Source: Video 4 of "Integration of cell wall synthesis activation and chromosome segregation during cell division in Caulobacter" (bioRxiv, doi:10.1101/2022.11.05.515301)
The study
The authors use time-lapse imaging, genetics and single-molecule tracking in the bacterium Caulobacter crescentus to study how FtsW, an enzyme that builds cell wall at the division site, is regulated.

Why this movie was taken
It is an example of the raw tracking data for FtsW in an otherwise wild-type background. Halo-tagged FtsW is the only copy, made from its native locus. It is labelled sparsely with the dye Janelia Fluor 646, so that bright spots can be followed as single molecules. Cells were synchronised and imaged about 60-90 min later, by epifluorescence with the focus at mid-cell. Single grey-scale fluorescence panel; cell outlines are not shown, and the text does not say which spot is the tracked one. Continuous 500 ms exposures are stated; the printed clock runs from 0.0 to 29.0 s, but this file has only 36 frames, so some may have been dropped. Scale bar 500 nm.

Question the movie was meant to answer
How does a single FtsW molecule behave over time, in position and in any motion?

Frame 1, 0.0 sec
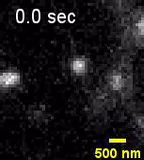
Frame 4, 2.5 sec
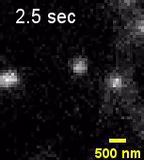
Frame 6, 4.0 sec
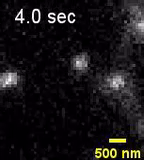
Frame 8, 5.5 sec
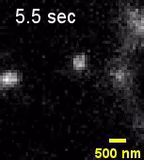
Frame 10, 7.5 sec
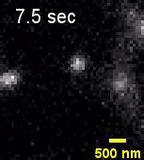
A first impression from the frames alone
Back-and-forth movement along two parallel lanes with a sideways transfer, rather than unrelated runs. Seen: read by eye, the track looks ordered. Until about 15.5 s (frame 20) the compact spot stays mostly in one band, moving back and forth toward and away from the right-hand neighbour. Between 15.5 and 17.5 s it shifts sideways by very roughly 150 nm. It then stays in the new band and again goes away (18-21.5 s) and back (21.5-26.5 s) along nearly the same axis. The step at 4.0 s looks like a partial, temporary sideways shift. The left-edge FtsW does not follow. Inference: FtsW may travel along one FtsZ filament cluster, transfer sideways to another and continue; the ring is known from other work to be a loose band of short overlapping filaments. Front and back arcs of a tilted ring, or a random walk in a small zone, could look similar. The notes report runs in different directions but not two lanes sharing an axis.

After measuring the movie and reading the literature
The "lane change" is movement around the ring
In this one tracked molecule, a cell-wall enzyme in a dividing bacterium does shift by about 150-200 nm, but the shift is mainly an ordinary run around the division ring that the authors already plotted, and its supposed two lanes are no clearer than random walks can give.

The tests that would settle lateral transfer (labelled FtsZ, 3D position, cell outlines over time, many tracks) cannot be run on this film. What follows rests on one molecule.

The first reader saw a central FtsW molecule shuttle in one band, cross sideways by about 150 nm at 15.5-17.5 s, and shuttle in a second band. The displacement is real. I fitted the spot in frames 1-33, with noise near 7-15 nm. It moves up-right by 150-200 nm between 15 and 18 s. A faint lower spot moves 19 nm the opposite way; the left-edge spot moves about 48 nm up but also left. Drift could supply a third at most.

The geometry decides the meaning. In Fig. S2B the cell under the spot points down-right at about 45 degrees (by eye), so the ring runs up-right. The shift points 68-70 degrees up-right: mostly around the ring, with a smaller part along the cell. The authors plot it as a 50.1 nm/s run; I measure 46 nm/s along the short axis. Their short-axis trace matches my track with r = 0.98 when angle (54 degrees) and a 1 s offset are fitted, and r = 0.92 at 69 degrees with no offset. Locally the change is a 2.5-3 s ramp, not a jump (rms 8 v 24 nm).

The lanes are unsupported rather than disproved. The five back-and-forth runs point from -34 to +38 degrees, though the last two are nearly parallel. The best two-level split explains 87% of the variance, which random walks reach in 6-24% of runs; a single step in time is reached in 5-21%, borderline at the low end. The test finds narrow simulated lanes but has little power at the widths measured here. In the one other movie tested, Video 3, the pattern is not beyond chance.

The authors' trace leaves out movement along the cell's length, which spans about 200 nm here. Some falls in stretches their trace marks as stationary. Its cause is untested. A ring about 100 nm wide with loosely overlapping filaments, as in E. coli, and a tilted ring are both possible. Videos 2 and 3 show minor-axis wander of 123-180 nm, but I did not tie it to their cell axes.

Changes of speed and direction are stated in the paper and known for related proteins; separate lanes for different complexes were suggested in B. subtilis. The published version could not be opened.

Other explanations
1. Two FtsZ-filament lanes with lateral transfer (first reader): about 5%. Against: the transfer lies nearer the ring direction than the cell length, is a ramp, runs share no one axis, two-level excess not beyond nulls. For: the two levels do not overlap, some nulls give only 5-7%, the last two runs are near-parallel, and broad lanes would escape the test.
2. Tilted ring, front and back arcs: concerns the cause of the axial wander and is compatible with the best explanation; I put it at about 25% as the main cause. For: at the same short-axis position (-47 to -57 nm) the axial position is -31 at 5.5 s and +84 to +95 at 10-10.5 s; the rise at 7.5-10 s starts at -105, near the lower end of the short-axis range (-133), as a passage round an edge would. Against: the fall at 19-21.5 s is at +122 to +47, well short of the upper end (+224).
3. Confined random walk: about 5%. For: two-level statistic within nulls. Against: increments positively correlated (0.42, 0.28) and the ramp fits to 8 nm.
4. Stage or cell movement: under 5%. Against: lower spot. For: left spot moves about 48 nm up.
5. Two molecules under one spot: under 5%. Against: width 4.5-5.9 px. For: amplitude falls from 203 to 139 by 9 s, then stays 118-168, which could be bleaching of a second dye or background; not separated.

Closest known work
Nearest: PMC10994842 (opened), B. subtilis PBP2B: 29% of processive runs end in a change of direction, and crossing tracks suggest complexes in different lanes slightly out of plane. Same lane idea, between molecules; the passages read show no transfer of one molecule.
PMC9525312 (opened), E. coli FtsN: tracks unwrapped into circumference and long-axis components; changes of speed and direction; septum about 100 nm wide. Same behaviour and method; different protein and species.
PMC7840769 (opened): FtsI follows FtsZ ends, may dissociate and diffuse; quasi-1D.
PMC2938336 (opened): E. coli Z-ring about 110 nm thick, loose overlapping bundle.
PMC6386697, PMC10994846 (passages): directional synthase motion elsewhere.
Not openable: PMC10683668 (published version of this work) and PMC8085133 (E. coli FtsW two-track).
Left as new: only the unplotted long-axis wander of this one molecule, cause unknown.

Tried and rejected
Left-edge spot as drift reference for the whole film: rejected, near the edge and changing shape at 12.5-14 s. Two-level and step tests over all axes against shuffled, Brownian, persistent and confined walks: not beyond the 5% level, lowest P 0.05-0.07. Positive control at a 0.90 cut-off: finds 15-nm lanes every time, 25-nm lanes 62%, 40-nm lanes 1%; the real track (0.87, widths 27-35 nm) lies where the test has little power. First tracking of Video 2 failed on a bad start and was redone. Whole-track ramp v step favours the ramp only modestly (BIC 4-5) and neither fits well. My first version said axial changes never occur near the ends of the short-axis range; the 7.5-10 s rise starts near the lower end, so the case against a tilted ring was weakened.

